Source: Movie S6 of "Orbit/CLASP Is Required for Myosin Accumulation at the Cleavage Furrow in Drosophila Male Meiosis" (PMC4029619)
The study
The authors film living primary spermatocytes from adult Drosophila testes, spread under mineral oil, as they go through meiosis I. They follow microtubules, contractile ring components and Orbit, the fly ortholog of the microtubule plus-end protein CLASP, in control, drug-treated, mutant and RNAi cells.

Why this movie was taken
It is a control, with no depletion, mutation or drug described, that follows two tagged proteins at once. Green is mRFP-Orbit. Red is GFP-Sqh, the myosin II light chain. These are display colours, swapped relative to the fluorescent tags. Single merged panel of fluorescence microscope images, with several cells in view; the caption does not say which cell is the one in the figure. The methods give one image pair every 30 s, but the interval between the frames of this file is not stated. No clock or scale bar is visible in the frames supplied.

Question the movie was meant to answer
Where are Orbit and myosin II, relative to each other, as a spermatocyte goes through meiosis I?

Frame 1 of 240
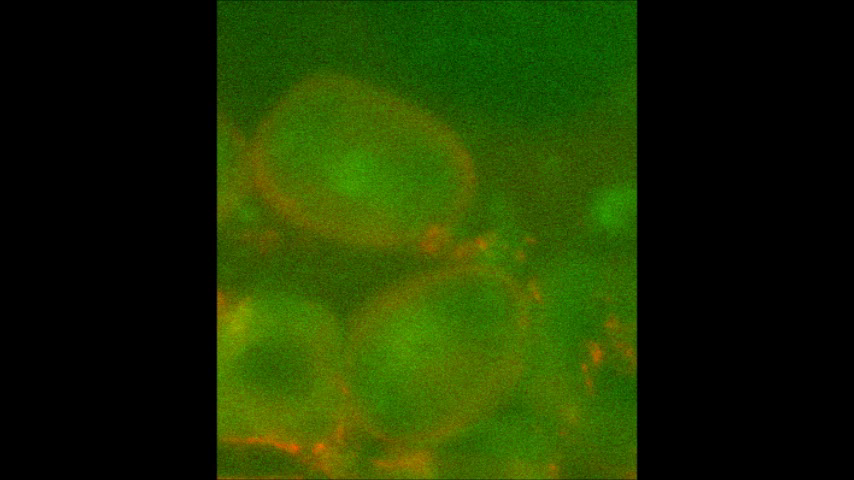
Primary spermatocytes are the large cells here. In the testis, 16 sister cells share a cyst, joined by ring canals, and enter meiosis I nearly together. Each builds a spindle, separates its homologous chromosomes, then pinches in two. Orbit, like other CLASPs, binds microtubule plus ends and stabilises them, so mRFP-Orbit should report spindle and, later, central spindle microtubules. GFP-Sqh marks myosin II, the motor of the contractile ring. Signals from midzone and peripheral microtubules are known to position that ring through Rho activation, so the test is whether Orbit and myosin II gather at the same place and time.

No cell in view has begun to furrow. In the upper and lower central cells, myosin II lies in a faint, fairly even cortical band, with no equatorial concentration there. Its cytoplasmic haze is thinner toward the two ends of each cell than across the middle, clearly in the lower cell and only slightly in the upper one. Spindle asters and their membranes probably leave such end zones, so a two-poled spindle may already be in place. Orbit's brighter patch lies near the middle of the upper cell, which suggests the body of that spindle rather than a pole; the exact stage cannot be read. The lower-left neighbour has a round area poor in both proteins, probably a still intact nucleus, so it may be at an earlier stage. Bright myosin II patches between cells could be ring canals or remnants of surrounding cells.

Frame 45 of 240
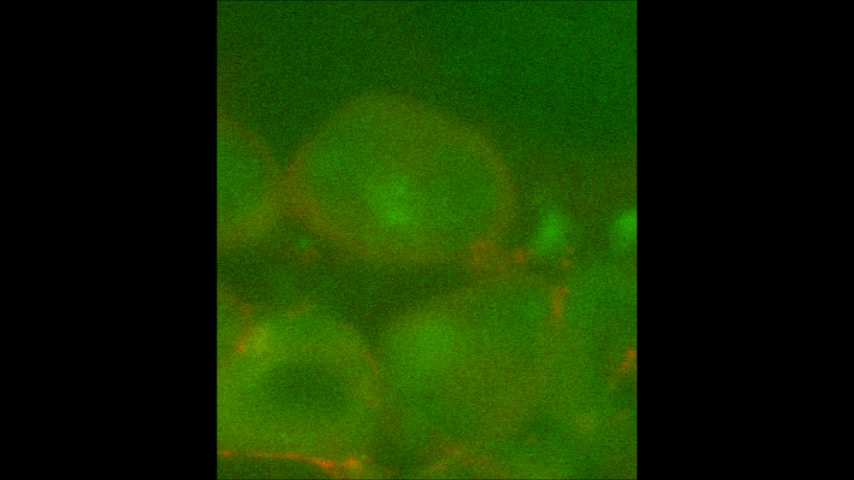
The central spermatocytes still appear to be before furrowing: neither has indented, and cortical myosin II has not gathered at either equator. In the upper cell, the myosin-poor zones at the two ends have become more distinct, and in both cells a brighter cytoplasmic myosin band separates them. This probably marks a two-poled spindle lying along the long axis, though without labelled tubulin or chromosomes metaphase cannot be told from early anaphase. Between the poles, the upper cell's Orbit patch has become more compact, shrinking by roughly a third, and has shifted toward one side of the cell. In the lower central cell, Orbit forms a patch off the spindle axis but well away from either end, so it is unlikely to be a pole. Orbit is known to concentrate on interior spindle material in these cells (PMC8870657), which fits a midregion patch.

Cortical myosin II looks weaker in both cells, but the cytoplasm and the patches between cells fade too and the group has shifted, so focus or bleaching explains this better than release from the cortex. The lower-left cell keeps its nucleus-like dark centre, consistent with an earlier stage. So far, Orbit is mainly internal and myosin II cortical, with no shared equatorial site.

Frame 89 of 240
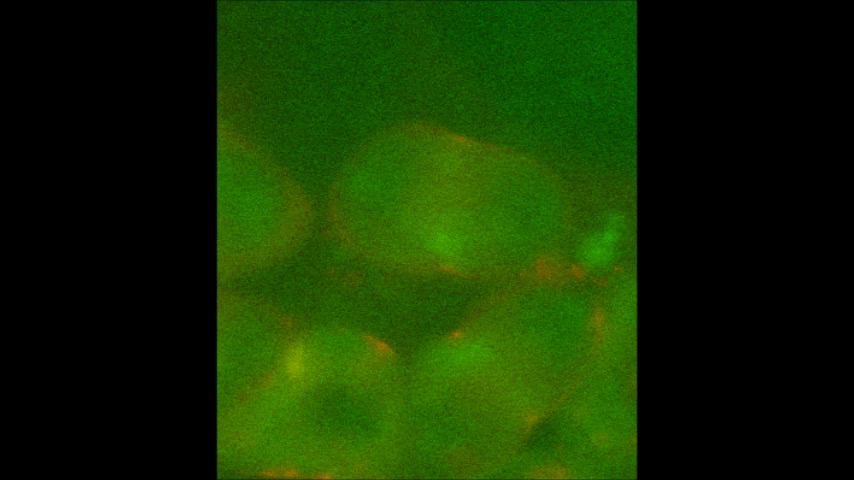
Both central spermatocytes are now starting cytokinesis, so anaphase has probably begun. Myosin II is redistributing from the poles to the equator: the cortex at the cell ends dims while a broad band across the middle holds or brightens, a contrast uniform bleaching would not give. Within this zone the upper cell then collects myosin II at two facing spots midway along the long axis, probably the two sides of a contractile ring seen in cross-section. The spots appeared late in the interval, and the cell has lengthened slightly, its upper edge flattening at one spot. The lower central cell shows a matching pair, one side of which was faintly visible earlier. Local Rho activation, the usual trigger, would explain this recruitment.

Orbit's main patch in each cell lies between the two myosin II spots, about a fifth of the way in from one of them, and the upper cell has a second, weaker Orbit focus near the other. These may mark bundles of midzone or peripheral microtubules reaching the equatorial cortex on both sides, unequally in focus or in strength. The two proteins now share the equatorial region but still look adjacent rather than overlapping.

The lower-left cell gains a cortical myosin II arc on one side, but without a clear partner and with its dark centre still present, its stage remains uncertain.

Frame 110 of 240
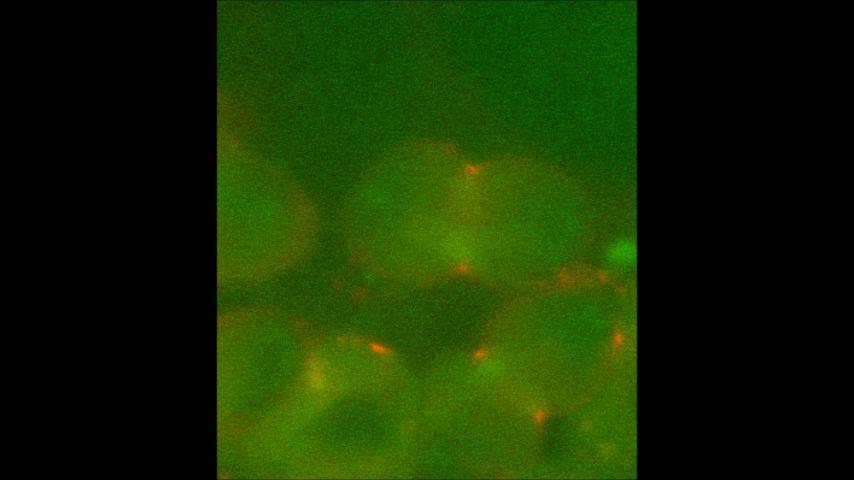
Both central spermatocytes are now constricting. Myosin II has condensed into compact, brighter spots, and the upper cell has indented at both of them, leaving two rounded lobes. The spots have moved about a quarter closer together in each cell, so the rings are closing to a similar extent, as expected for cells dividing nearly in step. Actomyosin contraction probably drives this, concentrating the motor as the ring shrinks.

Orbit's main patch stays in the equatorial region, beside one side of each ring, and has followed its spot inward. A weaker Orbit focus now lies just inside the opposite side in both cells, so Orbit-bearing microtubules probably meet the ring on both sides, unequally. In the upper cell a faint band carrying both signals spans the furrow; it may be midzone Orbit with out-of-focus ring myosin above or below. True overlap cannot be resolved.

The lower-left cell's myosin II arc has also condensed. The Orbit- and myosin-containing patch across from it was already bright before the arc appeared and has not moved toward it, so it is unlikely to be the other side of a ring.

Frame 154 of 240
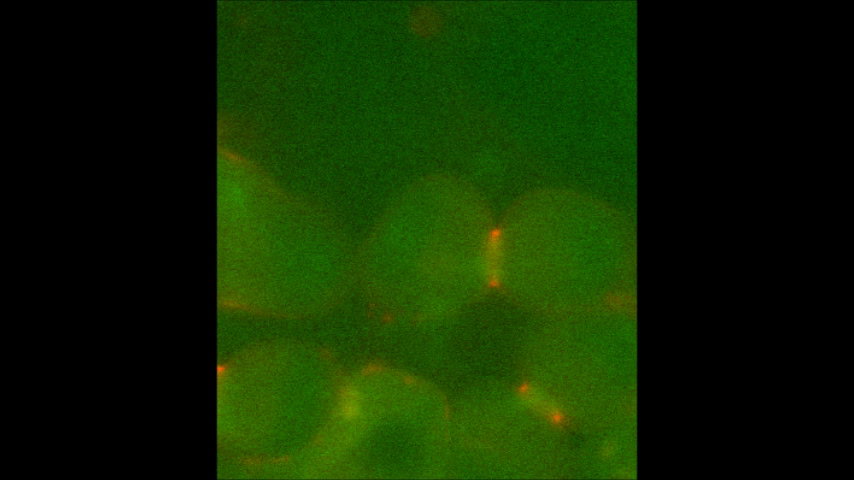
Both central spermatocytes are deep into furrowing: the facing myosin II spots are about half as far apart as before, after similar narrowing in each half of the interval. The rings therefore close fairly steadily and nearly in step, and the upper cell's lobes now meet at a narrow waist.

Orbit has gone from unequal foci just inside the ring to a narrow band bridging the two spots, clearest in the upper cell. Probably the ingressing ring gathers midzone microtubules into a tighter central spindle, whose bundles may in turn help sustain the furrow. In these cells peripheral and interior microtubules are known to coalesce as the furrow ingresses (PMC8870657). Myosin II signal also fills the band, but the ring's own upper or lower face could contribute it, so close association is better supported than molecular overlap.

The upper-left neighbour now shows facing cortical myosin II streaks, perhaps an early ring, with an Orbit patch just inside one of them, the arrangement the central cells had as their rings formed. The lower-left cell's myosin II arc has faded and broken up without constricting, which argues against a ring there, although focus may contribute.

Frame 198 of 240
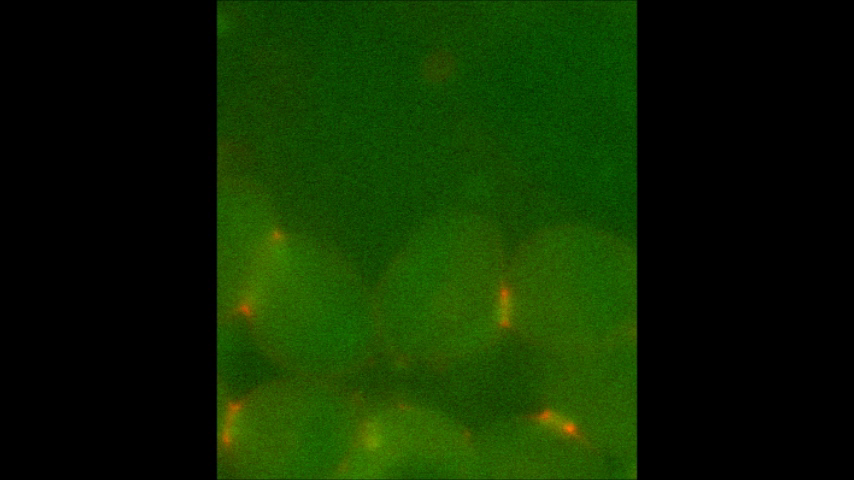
Both central spermatocytes keep closing their rings, but more slowly. The facing myosin II spots end about 60% as far apart as before, with somewhat more of the narrowing early. Slowing could reflect resistance from the compacted midzone or ring disassembly. The Orbit band shortens with each ring and still spans it, so Orbit-bearing central spindle microtubules are probably being squeezed into a tighter bundle inside the contracting myosin II. Molecular overlap remains unresolved.

The upper-left neighbour repeats the sequence later: its myosin II streaks have condensed into two spots, drawn to just over half their former separation, and its surface has indented. This confirms my tentative ring, and the central rings took about the same time over the same fractional closure. Its Orbit patch beside one spot has spread into a faint band across the ring with foci near both sides, as in the central cells earlier.

A further narrow ring with Orbit between its spots has drifted fully into view at the far left. The lower-left cell still shows no constriction, so its persistent two-signal patch may be a ring canal or midbody remnant; Orbit is a known component of male ring canals (PMC8870657).

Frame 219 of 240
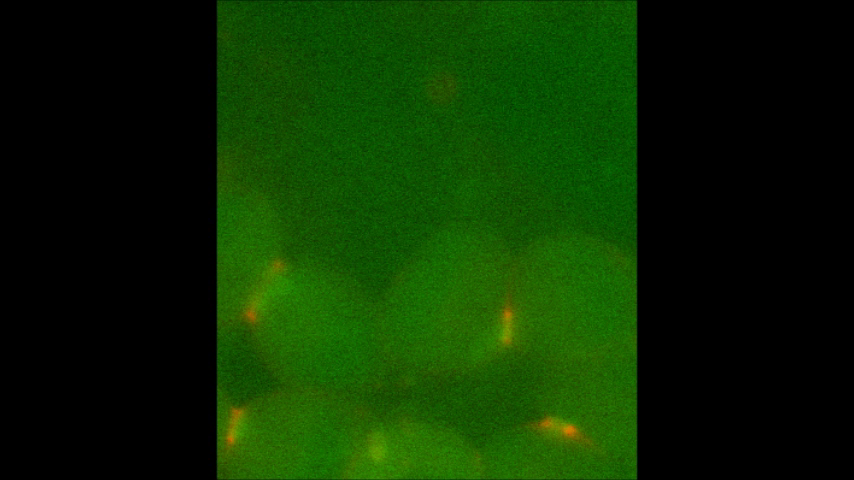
The two central spermatocytes are still constricting, but more slowly again, while the later upper-left cell closes its ring at its earlier pace. The central myosin II spots moved together by about 13%, against roughly 20 to 25% over each of the two preceding steps. In Drosophila male meiosis, cytokinesis is incomplete and rings stabilise as ring canals joining the daughters (PMC8870657). This deceleration with the ring still open may lead to that arrest, an alternative to the resistance or disassembly I suggested earlier, but the rings have not yet stopped. Orbit still lies between the spots of each central ring, so its microtubule bundle probably persists through the slowdown.

The upper-left cell narrowed its ring by about 30%, and its faint Orbit band became brighter and tighter, bridging both spots. This repeats the central cells' sequence, supporting a link between ring ingression and midzone compaction, though not its direction.

Myosin II signal has dimmed in cytoplasm as well as in several rings, so bleaching or focus explains this better than ring disassembly. The lower-left cell's two-signal patch persists without constriction.

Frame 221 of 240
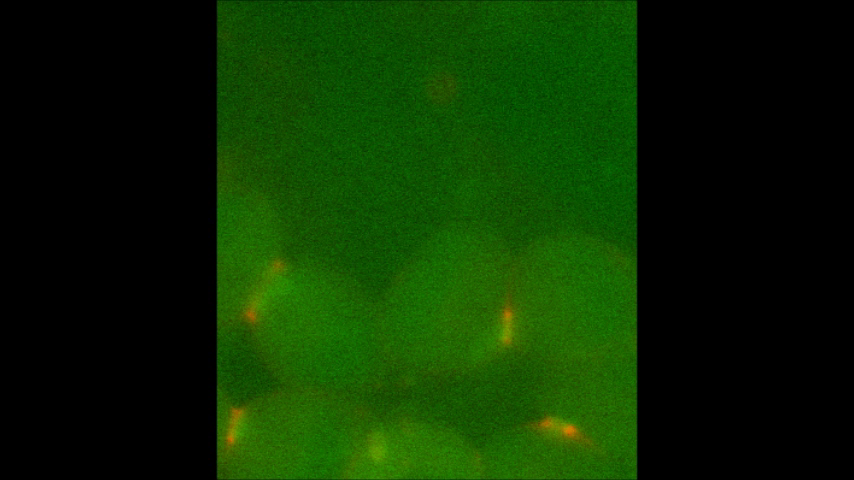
The spermatocytes show no new state here, because both frames repeat one acquired image: every ring keeps its width, and Orbit still bridges the facing myosin II spots in the two central cells, the upper-left cell and the narrow ring at the far left. The upper-left cell, which was closing its ring until the last note, has not moved either, as expected if no time has passed. The stillness of the central rings therefore says nothing about whether they have arrested as future ring canals.

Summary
In meiosis I, spindle microtubules tell the cortex where to assemble a myosin II ring, which divides the cell. The file holds only 11 distinct images, each repeated for about 22 frames, so changes are known only from one image to the next. Their interval is not stated. At 30 s per image the rings would close fivefold in three minutes; spermatocyte rings are reported to constrict fully within 20 minutes (PMC4631508), so the images may be further apart.

At frames 1–45, the two central spermatocytes carried myosin II evenly along the cortex, with myosin-poor zones at both ends that probably mark spindle poles, and Orbit in a diffuse patch between them. By frame 89, myosin II had shifted from poles to equator and gathered at two facing spots, probably a ring cut in cross-section, with Orbit mostly just inside one side. The rings then closed nearly in step: by frame 154 the spots were about 40% as far apart as at frame 89, and by frame 198 about a quarter. Orbit meanwhile became a narrow band spanning each ring, probably the compacted central spindle. Closure slowed, to about 13% in the last step, reaching about a fifth of the starting width at frame 219. A neighbour repeated the sequence three images later at a similar pace, with early myosin II streaks at frame 154 and a clear ring at frame 198, still closing at frame 219.

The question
The movie answers it partly. Before furrowing, Orbit is internal, in the middle of the probable spindle, and myosin II is cortical (frames 1, 45). As rings form, both occupy the equator, with Orbit inside the ring and stronger beside one part of it (frames 89, 110). During constriction, Orbit spans the space between the myosin II spots and narrows with them (frames 154, 198, 219); the later neighbour supports this order.

Whether Orbit also belongs to the ring is unresolved: blurred images in a single plane cannot separate it from out-of-focus ring myosin or signal crossover. Chromosomes and tubulin are unlabelled, so metaphase cannot be told from early anaphase, and a control cannot show whether either protein depends on the other.

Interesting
1. Orbit starts stronger beside one side of the ring in both central cells (frames 89–110) and the later neighbour (frame 154), with a weaker focus opposite in the central cells by frame 110. One set of peripheral microtubules may reach the cortex first, or the spindle may be tilted or off-centre. The asymmetry is fairly clear, its cause uncertain. Z-stacks with tagged tubulin would test this.

2. The two central rings and the one at the far left have similar small widths at frame 219. Closure may stop at a preset ring-canal size, but the central rings were still narrowing and no later image exists. I am fairly sure of the slowing; arrest was not seen. Longer imaging with anillin or septin markers would help.

3. A patch with both signals persists at the border of the non-dividing lower-left cell (frames 1–221). It could be an older ring canal retaining Orbit, a known component of male ring canals (PMC8870657); if so, connected sisters differ in timing. I am unsure, since autofluorescent debris could look similar. Ring-canal markers, untagged controls and dye transfer between the cells would test it.

